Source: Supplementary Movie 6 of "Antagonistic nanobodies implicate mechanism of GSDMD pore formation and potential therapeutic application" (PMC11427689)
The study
The authors raised nanobodies (VHHs, small single-domain antibodies) against GSDMD, a protein that forms plasma membrane pores after inflammasome activation, and test how they affect pore formation and cell death in human macrophages.

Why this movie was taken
It is the control-nanobody condition, for comparison with movies made with the anti-GSDMD nanobody VHH GSDMD-1. PMA-differentiated THP-1 cells expressing C1C-tagBFP (a caspase-1 CARD reporter recruited to ASC specks, so a sign of inflammasome assembly) were treated with MxiH to activate the NLRC4 inflammasome. The medium contained the unrelated nanobody VHH NP-1, a low concentration of AF647-labelled VHH ASC (binds ASC) and propidium iodide (PI, a DNA dye that enters cells with a compromised membrane). Live confocal; one focal plane from Z stacks. Panels are unlabelled; probably, left to right: C1C-tagBFP (green), VHH ASC-AF647 (cyan), PI (red), and brightfield with green and red. Printed clock 00:30 to 01:49, probably h:min after treatment; 21 frames, about 4 min apart if so. Scale bar 25 µm.

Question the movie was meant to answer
Do the reporter, the labelled nanobody, PI and cell shape change over time with the control nanobody, and if so where and in what order?

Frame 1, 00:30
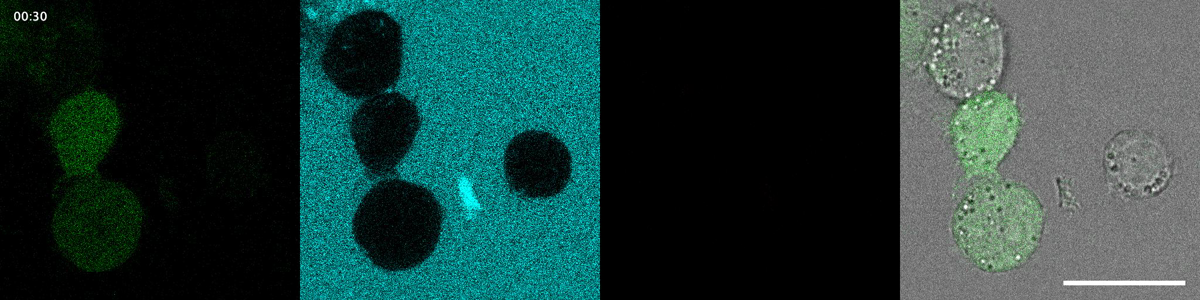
These macrophages are still intact and have not visibly assembled an inflammasome. From other work, MxiH, a bacterial type III secretion needle protein, is sensed in the cytosol by NAIP, which triggers NLRC4 assembly. NLRC4 recruits ASC, which polymerises into a single large speck that concentrates and activates caspase-1. Caspase-1 then cuts GSDMD, freeing an N-terminal fragment that oligomerises into plasma membrane pores. These pores pass ions and small proteins, and the cell may swell and finally rupture.

The movie tests each step: C1C-tagBFP should collapse from the cytosol onto a speck, PI should reach nucleic acids once the membrane leaks, and VHH ASC, about 15 kDa before labelling, should enter and bind the speck only if the opening admits a small protein. VHH NP-1 has no target here, so the pathway should run unhindered.

At 00:30 the reporter is diffuse in two touching cells, one tapered and one large and round, and in a fifth, poorly focused cell cut off by the field edge beside the uppermost one. It is weak in the uppermost and the separate cell, so a speck could be missed there. VHH ASC fills the medium but is excluded from all four clearly outlined cells, and no PI signal appears; together these indicate sealed membranes. The edge cell excludes VHH ASC only partly, to about half the medium level, probably because it lies out of focus, and carries a few bright VHH ASC spots, perhaps nanobody taken up or stuck to its surface. A bright VHH ASC-positive fragment lies outside the cells, probably debris from an earlier death or nonspecific binding.

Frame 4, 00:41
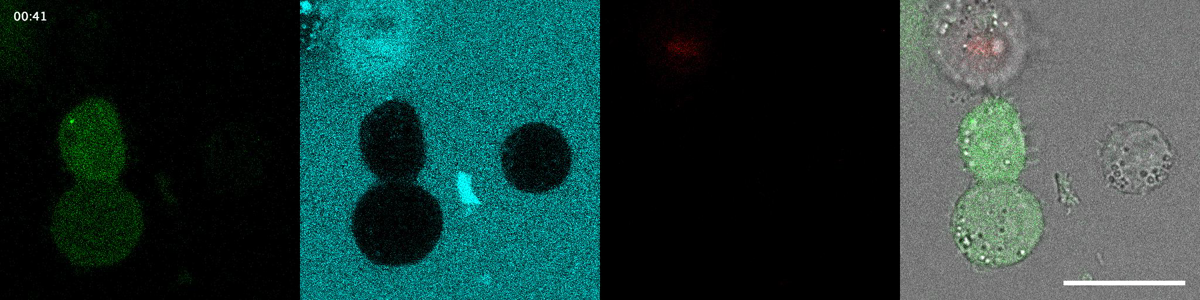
Two neighbouring macrophages are now at different stages of the pathway. The uppermost cell has lost its membrane barrier: by 00:33 VHH ASC has reached about a quarter of the medium level inside it and a faint, diffuse PI signal is already there, and by 00:37 VHH ASC matches the medium while PI gathers near the cell centre, probably in the nucleus. The openings therefore admit a small protein and a small dye within the same four minutes. That fits GSDMD pores, about 21 nm across in other work [PMC8748731], but rupture would look the same at this interval. PI keeps brightening to 00:41, probably as more dye reaches nucleic acid. By 00:41 VHH ASC exceeds the medium level by about a third, so something inside retains it, perhaps ASC or nonspecific sites. The cell also looks broader and paler, consistent with swelling or spreading. No speck is visible in this weakly reporting cell.

In the cell below it, C1C-tagBFP forms its first bright point near the edge at 00:41, probably a new ASC speck, with much reporter still diffuse. This cell still excludes VHH ASC and PI, so its inflammasome assembled before detectable leakage. The other two outlined cells remain sealed.

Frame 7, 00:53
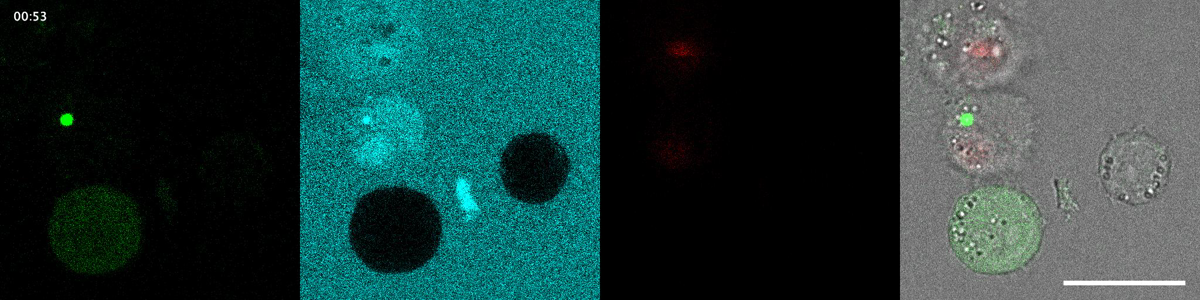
The middle macrophage now runs from inflammasome assembly to membrane failure in about 12 minutes. By 00:45 its ASC speck has grown and diffuse C1C-tagBFP has dimmed by about a third while VHH ASC is still excluded, so the speck is drawing reporter from an intact cytosol. At 00:49 VHH ASC begins to fill the cell and already marks the speck brightly, as expected if densely packed ASC captures the first nanobodies to enter. A very faint, diffuse PI signal arrives in the same frame, so dye and nanobody become detectable together. By 00:53 VHH ASC exceeds the medium level, PI has gathered in a patch, probably the nucleus, and the cell is broader and paler. The remaining diffuse reporter is gone, through recruitment, leakage or both. GSDMD pores probably started the leak, but later rupture could contribute.

The uppermost cell shows a speck positive for reporter and VHH ASC at 00:45, supporting inflammasome-driven death there; its later absence probably means it left the focal plane. The reporter-bearing cell at the field edge loses its diffuse C1C-tagBFP between 00:41 and 00:49 while VHH ASC rises to the medium level by 00:53, so it too has probably assembled an inflammasome and leaked, though it is poorly focused, shows no speck and gives no clear PI in the part in view. The large lower cell and the separate cell remain sealed, so timing is set cell by cell.

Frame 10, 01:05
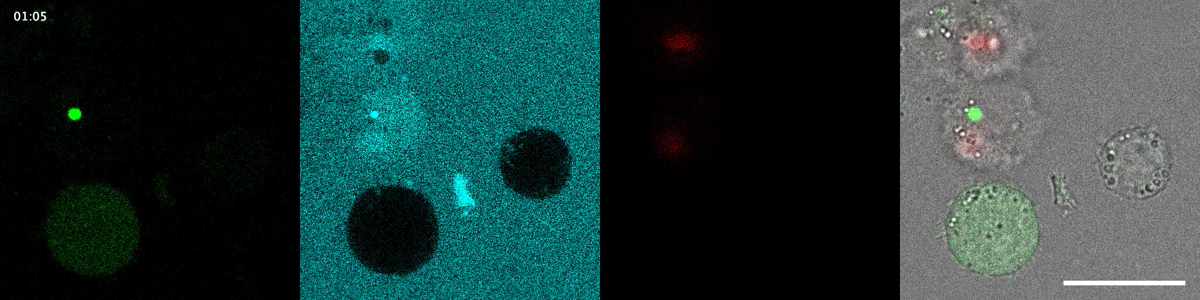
The permeabilised macrophages are now settling after membrane failure, and no new cell dies. In the middle cell, the ASC speck persists with strong C1C-tagBFP and VHH ASC signals, as expected if dense, polymerised ASC holds the nanobody. Its diffuse VHH ASC falls only slightly relative to the medium, which is itself dimming, and stays about 1.4 times the medium level over the PI-positive patch and 1.25 times elsewhere, so most of the extra nanobody is retained. The uppermost cell gives up more, from about 1.3 times the medium level at its peak to 1.1 times by 01:05, so its nanobody, or the soluble targets carrying it, probably leaks away. PI in the middle cell's patch nearly doubles from 00:53 to 01:05, so dye is still loading nucleic acid well after the membrane opened, and the cell remains broad and pale.

The uppermost cell keeps a steady PI signal. A round compartment inside it still excludes VHH ASC, so it is probably a sealed vacuole or a lipid droplet within a leaky cell.

The large lower cell retains diffuse C1C-tagBFP and a sealed membrane. The separate cell also excludes VHH ASC from most of its interior and lacks PI. Small VHH ASC-positive spots near its edge, at 00:57 and again at 01:05, may be nanobody taken up by endocytosis or lying in membrane folds, rather than general leakage.

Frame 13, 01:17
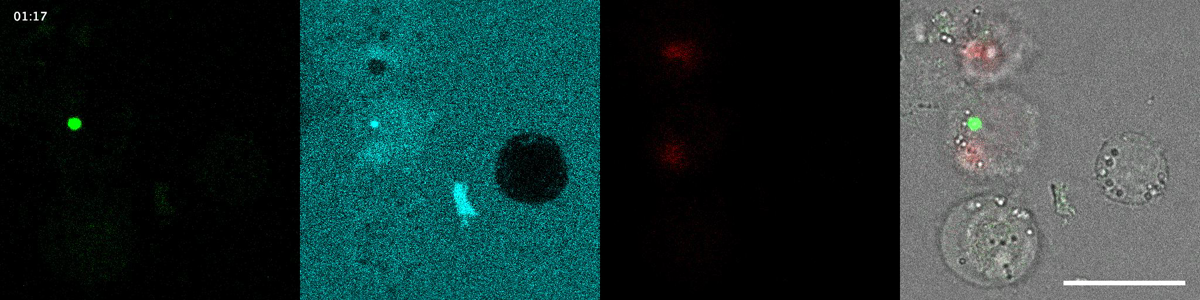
The large lower macrophage has now lost its membrane barrier, and its reporter began to change first. It looks sealed and evenly filled with C1C-tagBFP until 01:09. By 01:13 the diffuse reporter has dimmed by about a quarter, most at the outer rim, while VHH ASC is still excluded. Protein leakage therefore does not readily explain the early loss; recruitment to an ASC speck outside this focal plane is more likely, although no speck is seen.

By 01:17 VHH ASC has equalised with the medium, so openings passing a small protein formed and the cell filled within about 4 minutes. Faint, diffuse PI is present throughout the cell in the same frame, so dye and nanobody again become detectable together. The remaining reporter is now almost gone, perhaps partly by leakage, and the cell looks paler and slightly broader with its interior more distinct. GSDMD pores fit this sequence, but rupture cannot be excluded.

A round body positive for C1C-tagBFP and weakly for VHH ASC comes into view at 01:13 only, between the uppermost cell and the edge of the field. It is probably an ASC speck passing through the focal plane, from the uppermost cell or from the edge cell that lost its diffuse reporter earlier. The middle cell keeps its double-labelled speck, while the separate cell remains largely sealed and PI-negative.

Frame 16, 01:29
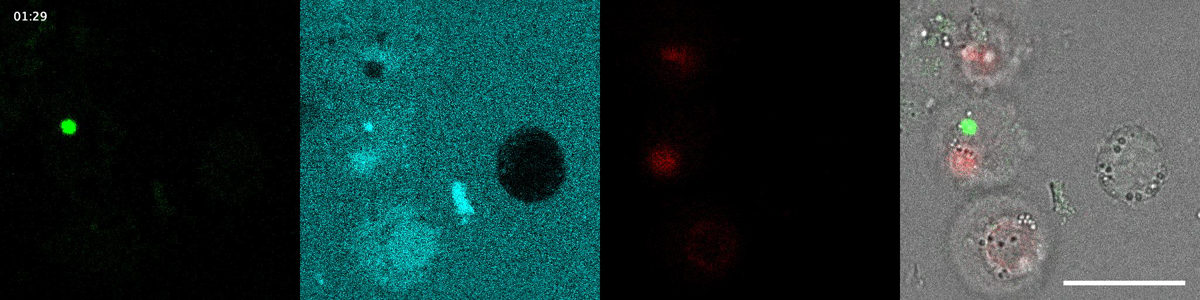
The large lower macrophage is now passing from membrane leakage to retention of what has entered, repeating the sequence of the other two. VHH ASC exceeds the medium level by about a third at 01:21, so intracellular sites are binding it, perhaps unpolymerised ASC or nonspecific targets, and most strongly over the central body. PI, diffuse when the cell first filled, now concentrates there from 01:21 and roughly doubles by 01:29. It forms a ring around the central body, probably marking the nuclear edge or perinuclear RNA. The cell becomes paler and slightly broader, while its centre stays distinct, so the remnant keeps internal structure. Still no speck appears in this plane, leaving inflammasome assembly here inferred. At 01:25 only, a faint reporter-bearing ring about 11 µm across lies between this cell and the middle one, perhaps a bleb or membrane remnant crossing the focal plane.

In the middle cell, the double-labelled speck persists and the PI-positive patch brightens by more than half. VHH ASC in that patch rises too, from about 1.5 to 1.7 times the medium level, while the surrounding cytoplasm fades slightly to 1.2 times. Nuclear ASC or nonspecific binding could retain it, though the focus may also have shifted toward the nucleus. The separate cell remains sealed and PI-negative.

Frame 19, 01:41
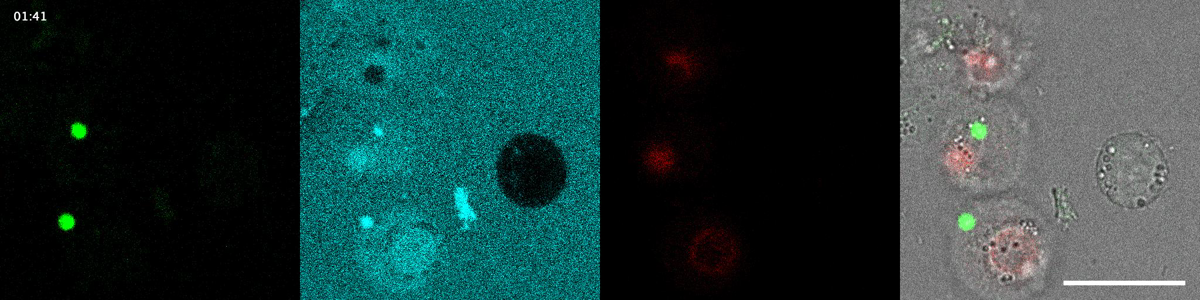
The large lower macrophage now reveals an ASC speck, supporting the inflammasome assembly that was only inferred before. The speck appears at its margin at 01:37, already compact and positive for both C1C-tagBFP and VHH ASC, and looks larger by 01:41. This cell's diffuse reporter was almost gone by 01:17, leaving little to build so bright a signal. The speck therefore probably formed before leakage and has drifted into this focal plane, rather than assembling now. Because it lies so near the edge, a speck released from this or another cell remains possible.

PI in this cell keeps rising, to about 1.7 times its 01:29 level around the central body, which it still outlines, so its nucleic acid is not yet saturated 24 minutes after the cell filled. VHH ASC stays raised there at about 1.5 times the medium, so that region survives as a binding compartment. In the middle cell, the speck shifts by about 3 µm relative to the PI-positive nucleus, suggesting that one or both are only loosely held in the dead cell.

The separate cell still excludes VHH ASC and PI. Its vesicles or droplets rearrange and fine projections come and go at its edge, as they have since the start, consistent with a living cell.

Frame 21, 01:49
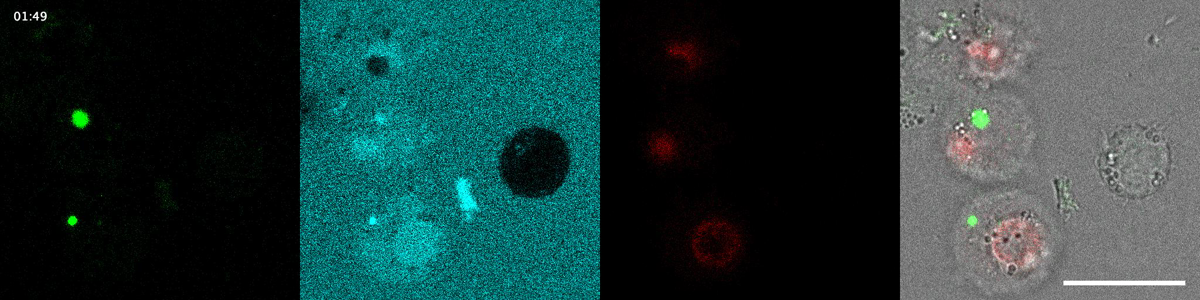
The permeabilised macrophages persist as remnants, and no further cell loses its membrane barrier. The large lower cell is still loading PI, which rises by about another third around its central body by 01:49, while VHH ASC stays raised there. Its speck's apparent area falls by about 60% in one step by 01:45 and then holds, with both C1C-tagBFP and VHH ASC still bright. In other work, VHH ASC at high concentration dismantles specks exposed by pyroptosis [PMC9174887], so disassembly deserves consideration. The nanobody is dilute here, the change is a single step, and the middle cell's speck has stayed strong for an hour after binding it, so a speck shifting through the focal plane is more plausible. It also moves about 1.5 µm inward relative to the central body and lies within the cell outline, making a speck released from elsewhere less likely.

The middle cell's speck keeps strong C1C-tagBFP, but its VHH ASC signal weakens slightly at 01:49; a focus offset could explain this, so nanobody loss is not established.

The separate cell still excludes VHH ASC and PI while its vesicles and edge keep rearranging, consistent with life. Small VHH ASC spots still lie inside its boundary, favouring endocytic uptake. Its very weak reporter cannot rule out an assembled inflammasome.

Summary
MxiH activates NAIP-NLRC4, which recruits ASC into a speck that activates caspase-1; caspase-1 cleaves GSDMD, whose N-terminal fragments form membrane pores. That chain is known from other work. This movie shows its beginning and end: C1C-tagBFP reports speck assembly, while VHH ASC and PI report membrane failure.

At 00:30 four clearly outlined macrophages are sealed. The uppermost leaks first: VHH ASC and faint PI enter by 00:33, PI gathers at the nucleus from 00:37 and a speck is seen at 00:45. The middle cell forms its speck at 00:41 while sealed, admits VHH ASC and a trace of PI at 00:49 and shows nuclear-region PI by 00:53. The large lower cell loses diffuse reporter at 01:13, fills with VHH ASC and faint PI by 01:17, and its speck enters view at 01:37. Each leaky cell becomes broader and paler, then persists as a remnant. In the middle and lower cells, nuclear-region PI goes on rising for tens of minutes. A fifth, poorly focused cell at the field edge loses its diffuse reporter and its VHH ASC exclusion between 00:41 and 00:53. The separate cell remains sealed through 01:49. GSDMD pores probably start the leakage, but later rupture could contribute.

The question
Yes, all four readouts change under VHH NP-1, in three of four clearly outlined cells. The middle cell gives the clearest order: a cytosolic speck (00:41), then VHH ASC throughout the cell and on the speck with the first trace of PI (00:49), then nuclear-region PI with broadening and paling (00:53). In all three cells VHH ASC and PI become detectable in the same frame, so any order between them is faster than the 4-minute interval; what lags is PI build-up at the nucleus. The lower cell supports reporter change before entry (01:13, then 01:17), but its speck is seen only at 01:37. The uppermost cell's weak reporter leaves its order uncertain.

The movie answers the question clearly for one cell and partly overall, given few cells and one focal plane. It cannot separate pores from rupture. Alone it cannot show how VHH GSDMD-1 differs. In two of the paper's VHH GSDMD-1 movies, speck-bearing cells shrink and bleb while staying almost PI-free, with VHH ASC inside at about a third of the medium level or less through 01:29. That contrast makes GSDMD the likely route of full permeabilisation here.

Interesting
1. Leaky cells accumulate VHH ASC above the medium level, then distribute it unevenly. In the middle cell the PI-positive region goes from 1.4 to 1.7 times the medium (01:05–01:29) while the cytoplasm slips to about 1.2 times. Nuclear ASC or nonspecific binding could explain this, and a focus shift could contribute. The retention is fairly clear, its cause unknown. Test ASC-knockout cells and labelled VHH NP-1.

2. PI forms a ring around the lower cell's central body (clearest 01:29–01:49) but a compact patch in the middle cell. Nuclear-edge chromatin, perinuclear RNA or different focal depths could explain the contrast. Nuclei round up and condense as pyroptotic cells lose integrity in other work [PMC6294780], so the two cells may also differ in nuclear state. I am moderately sure of the pattern, less of its meaning. Test with a nuclear-envelope marker, RNase after fixation and full Z stacks.

3. The three neighbouring cells leak in spatial order (00:33, 00:49, 01:17), and the edge cell, next to the first, probably leaks at about 00:49, while the separate cell survives. Death signals might spread locally, but chance or unequal MxiH uptake could explain it. Confidence is low with five cells. Test death timing against distance in many cells, and mix in NLRC4-deficient neighbours.

